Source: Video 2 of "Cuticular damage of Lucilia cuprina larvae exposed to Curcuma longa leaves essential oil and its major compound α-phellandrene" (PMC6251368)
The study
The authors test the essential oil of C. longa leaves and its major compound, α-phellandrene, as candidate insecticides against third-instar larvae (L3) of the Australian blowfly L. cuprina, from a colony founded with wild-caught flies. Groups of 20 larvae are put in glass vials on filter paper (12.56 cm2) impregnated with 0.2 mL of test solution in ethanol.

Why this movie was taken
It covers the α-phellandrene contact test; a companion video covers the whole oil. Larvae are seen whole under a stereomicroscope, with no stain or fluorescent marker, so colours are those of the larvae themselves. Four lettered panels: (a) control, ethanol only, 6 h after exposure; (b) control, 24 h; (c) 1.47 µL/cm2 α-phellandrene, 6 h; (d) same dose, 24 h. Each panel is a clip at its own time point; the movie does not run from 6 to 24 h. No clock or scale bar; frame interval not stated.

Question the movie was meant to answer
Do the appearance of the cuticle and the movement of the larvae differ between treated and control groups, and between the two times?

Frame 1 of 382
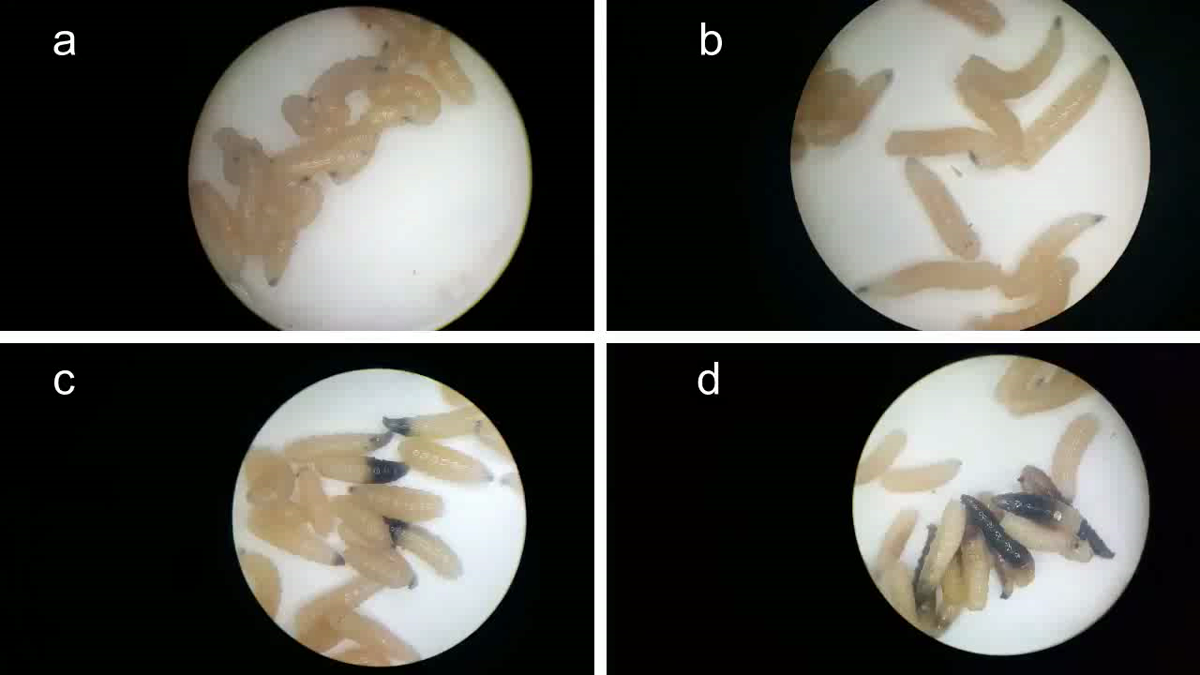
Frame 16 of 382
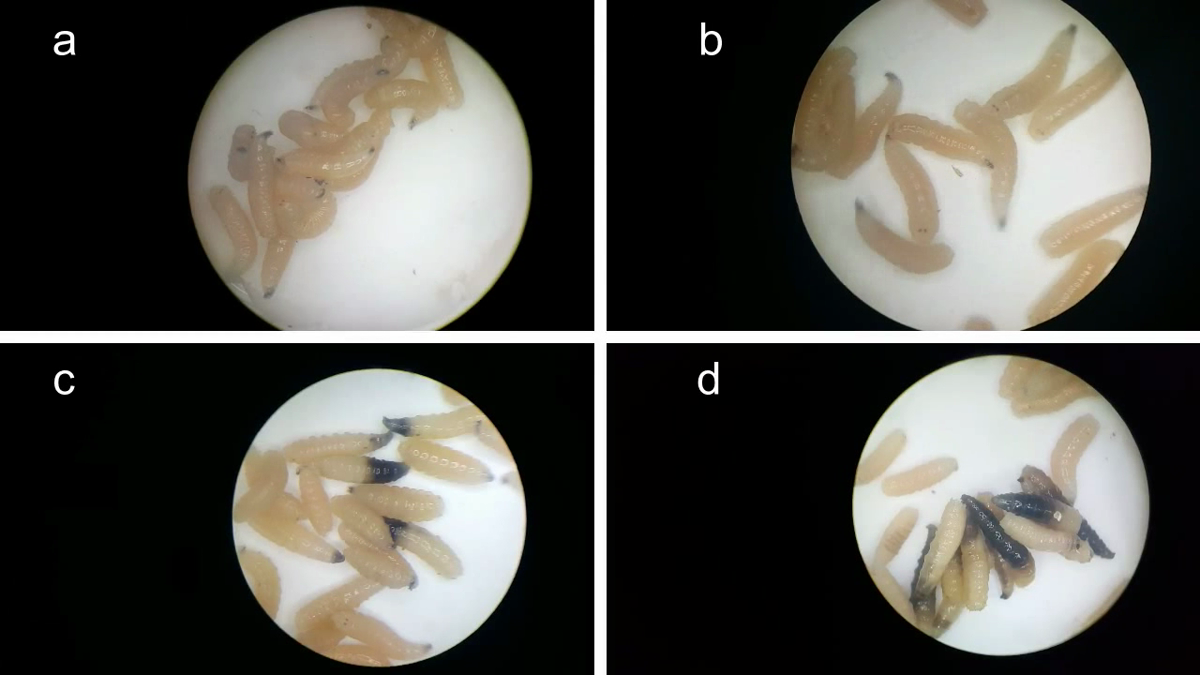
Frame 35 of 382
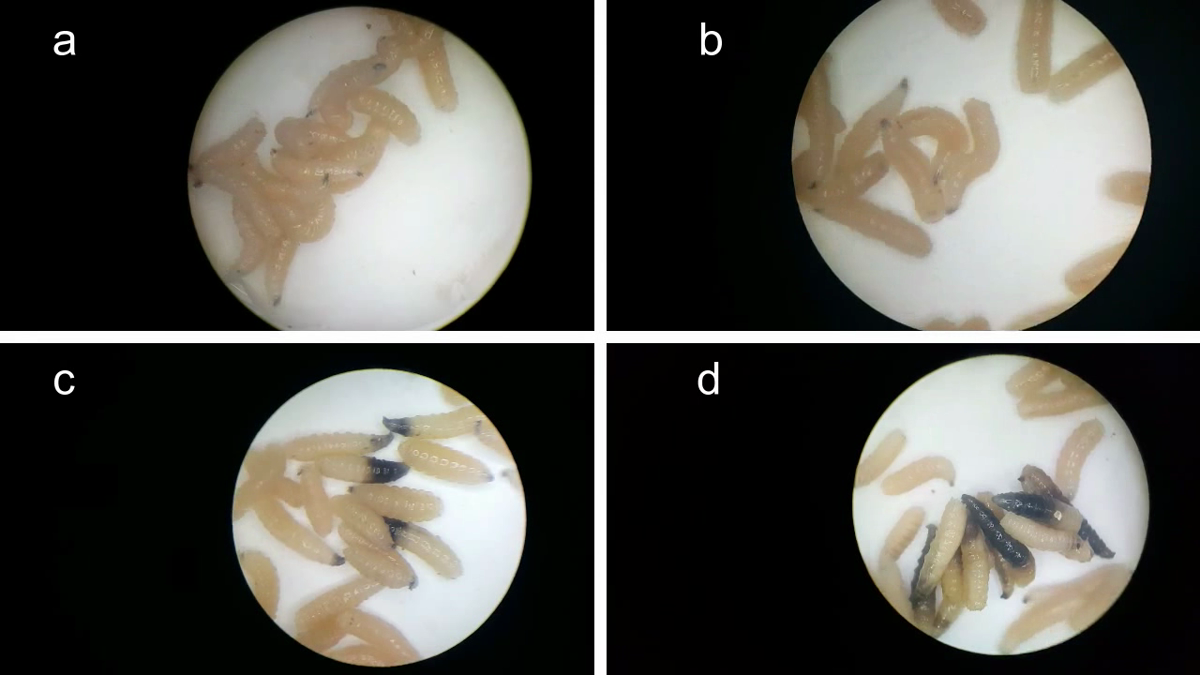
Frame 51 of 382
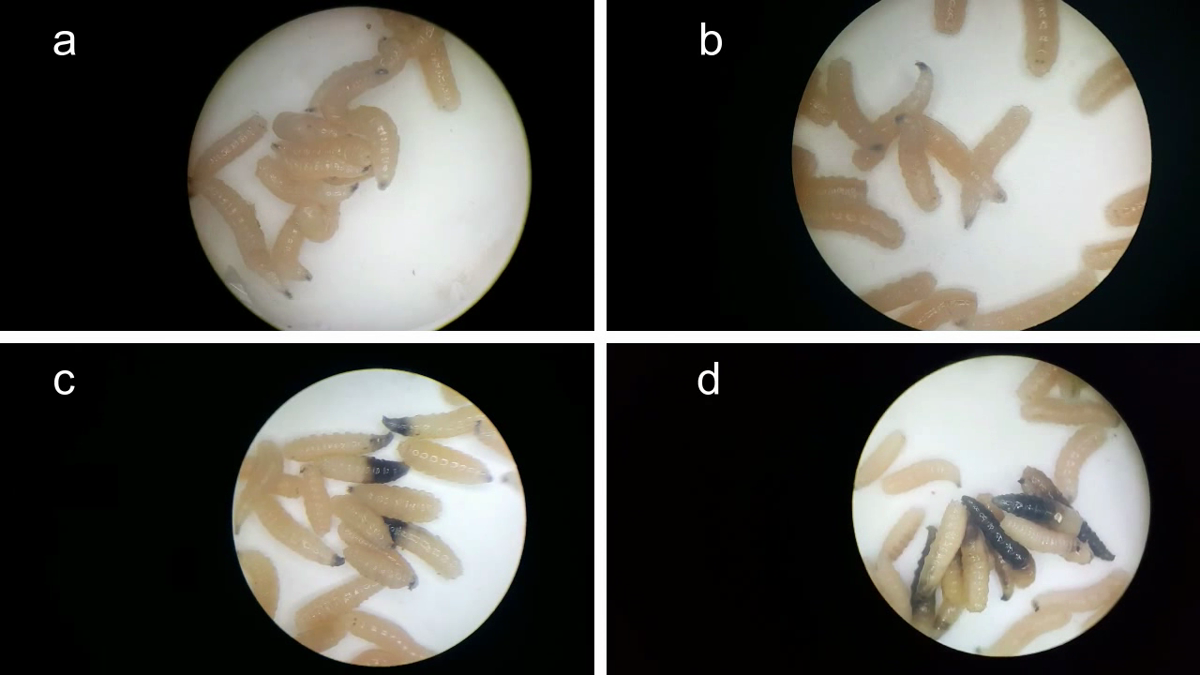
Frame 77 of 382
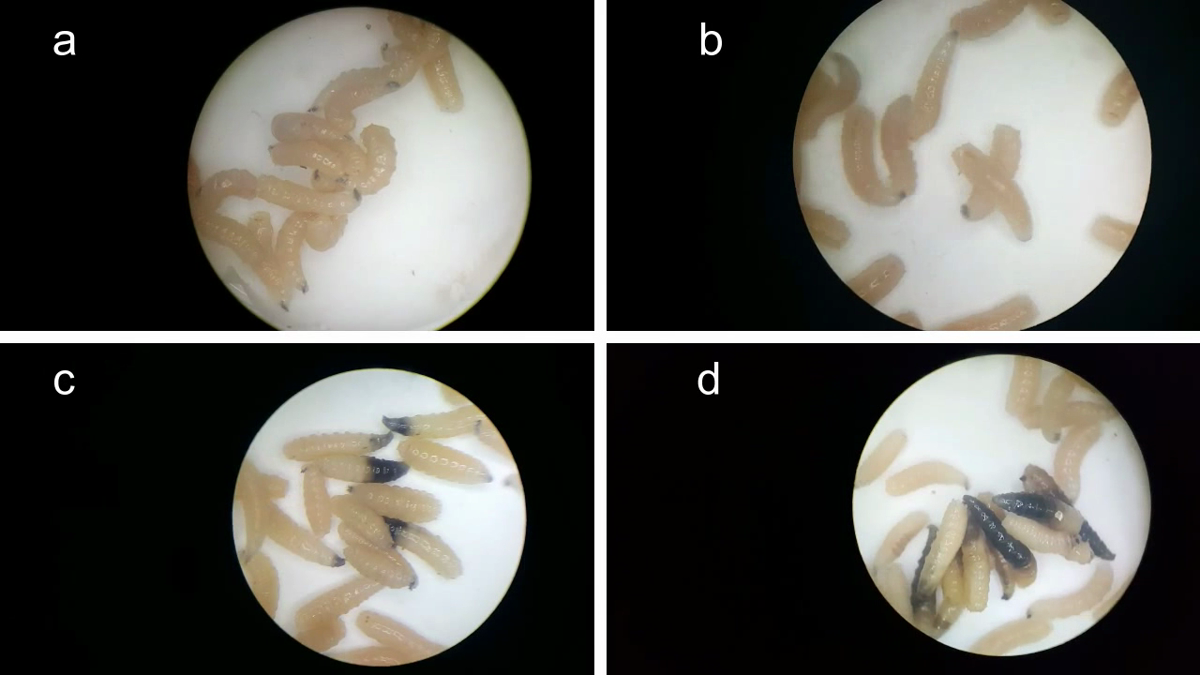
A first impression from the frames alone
Larvae without visible pigment also stay motionless. Seen: several fully pale treated larvae keep position and shape throughout while others move nearby. Inference: loss of nerve or muscle function may precede blackening or be independent of it, so scoring cuticle colour alone would miss affected animals. Rest is possible, so paralysis is not shown.

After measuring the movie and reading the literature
Some pale treated maggots barely move
Six hours after contact with a plant-oil compound, four blowfly maggots that had not visibly blackened stayed in place for a whole clip, but one of them shortened slightly on its own and an untreated maggot was just as still for 160 frames, so paralysis is not shown.

What could not be tested comes first: nobody prodded these maggots, no larva is followed from 6 to 24 h, and the frame interval is not stated. The test that could be run, how still untreated larvae are, partly went against the claim. One control larva shifted no more than 0.6 px between windows over frames 160-320, though it moved several pixels before and after. Stillness of this kind is therefore not specific to treatment.

What is seen at 6 h: four larvae with no blackening on the visible body (C3, C5, C6, C7) keep their place for all 382 frames while neighbours crawl. Camera drift was under 0.6 px, and the same tracking loses a crawling larva in 55% of frames.

They do not all keep their shape. Before any visible push, one of four, C5, drew in its rear: 4.1 px at the rear patch, 1.9 px at the next, under 1 px further forward, with two template times; an edge trace gives 2 px. The other three stayed close to the range of the black-tipped larvae. One half-black larva's pale end also moved 1.1-2.1 px, so the contrast is not clean. After frame 165 crawling neighbours disturbed the cluster; C3's tip and C7's tip then moved 2-5 px, which may be passive. Neither C3 nor C5 crawled away.

At 24 h the claim is not supported: none of three still pale bodies in the pile is securely free of dark or hidden ends. The whole-oil video shows one similar larva by eye and others shifting slowly; its controls look like the same clips.

I read the four larvae as sluggish or moribund through graded intoxication, at 50%, with rest as the main rival at 30%. Cause, nerve or muscle failure, and order relative to blackening are untested. C5's shortening argues against all four being dead.

The paper reports decreased motility at 6 h and recovered motion in some larvae at 24 h for the group, not per animal, and has no figures or supplementary PDFs. The nearest paper opened describes motionless maggots with body contraction and mouthpart movements after Stemona extract or imidacloprid. Left as new are four larvae in one clip: a minor case of a known kind. The deciding test is to prod and follow marked pale larvae beside resting controls.

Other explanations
1. Ordinary rest or reluctance to move (0.3). For: one control larva, 0.6 px or less over frames 160-320. Against: it moved several px before and after; treated larvae stayed put when jostled. Only one control larva was measured.
2. Dead but not yet blackened (0.12 as the account for all four). For: no escape; C3, C6 and C7 show nothing above the black-larva range before contact. Against: C5's graded shortening with nothing seen touching its rear, though slow passive settling is not fully excluded.
3. Hidden pigment (0.08 at 6 h; likely for several at 24 h). For: overlaps, and D3 and D4 have dark ends. Against: C3 and C5 are almost fully visible.
Artefact: camera drift at 6 h is excluded by black-larva references. Frames 1-12 were left out because frame 1 is blocky.

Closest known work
Nearest: PMC10514196 (opened by search words). House fly and Chrysomya third instars given Stemona extract or imidacloprid move fast, then become motionless with body contraction and quick mouthpart movements. Same: immobile fly maggots with residual movement early in intoxication. Differs: compounds, species, and an outcome of abnormal pupation. Left as new: only four unblackened still L. cuprina larvae in one 6 h clip with this compound, one of them shortening.
PMC6657013 (opened): same compounds on Cochliomyia macellaria; reduced movement and darkening by group.
PMC6612029 (opened): Tagetes oil on L. cuprina; loss of motility with softening, dryness and colour change, by group.
PMC5943938 (opened): review; essential oils cause paralysis then death, and phellandrene is listed in its acetylcholinesterase tables.
PMC13604412 (opened): review listing paralysis and death and citing the companion tissue study.

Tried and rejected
Withdrawn from my first draft: 'two or three' pale larvae moving by themselves (only C5, 1 of 4, passes before contact); C3's early edge trace, since neighbour C9 lies close to that tip and may enter the trace; and 'blackened larvae show no comparable change' (C1's pale end 1.1-2.1 px).
Small-patch tracking (19 px) aliased by one segment. The panel a reference failed in a check, and the control parts of checks crashed on a slicing error; a check is the valid run. Body hue as a marker: still 80-98 against movers 81-85 at 6 h; 91-100 against 67-95 at 24 h; uneven light, rejected. M1 as a treated larva that crawls then rests: overlapped and pushed by a crawler, ambiguous.

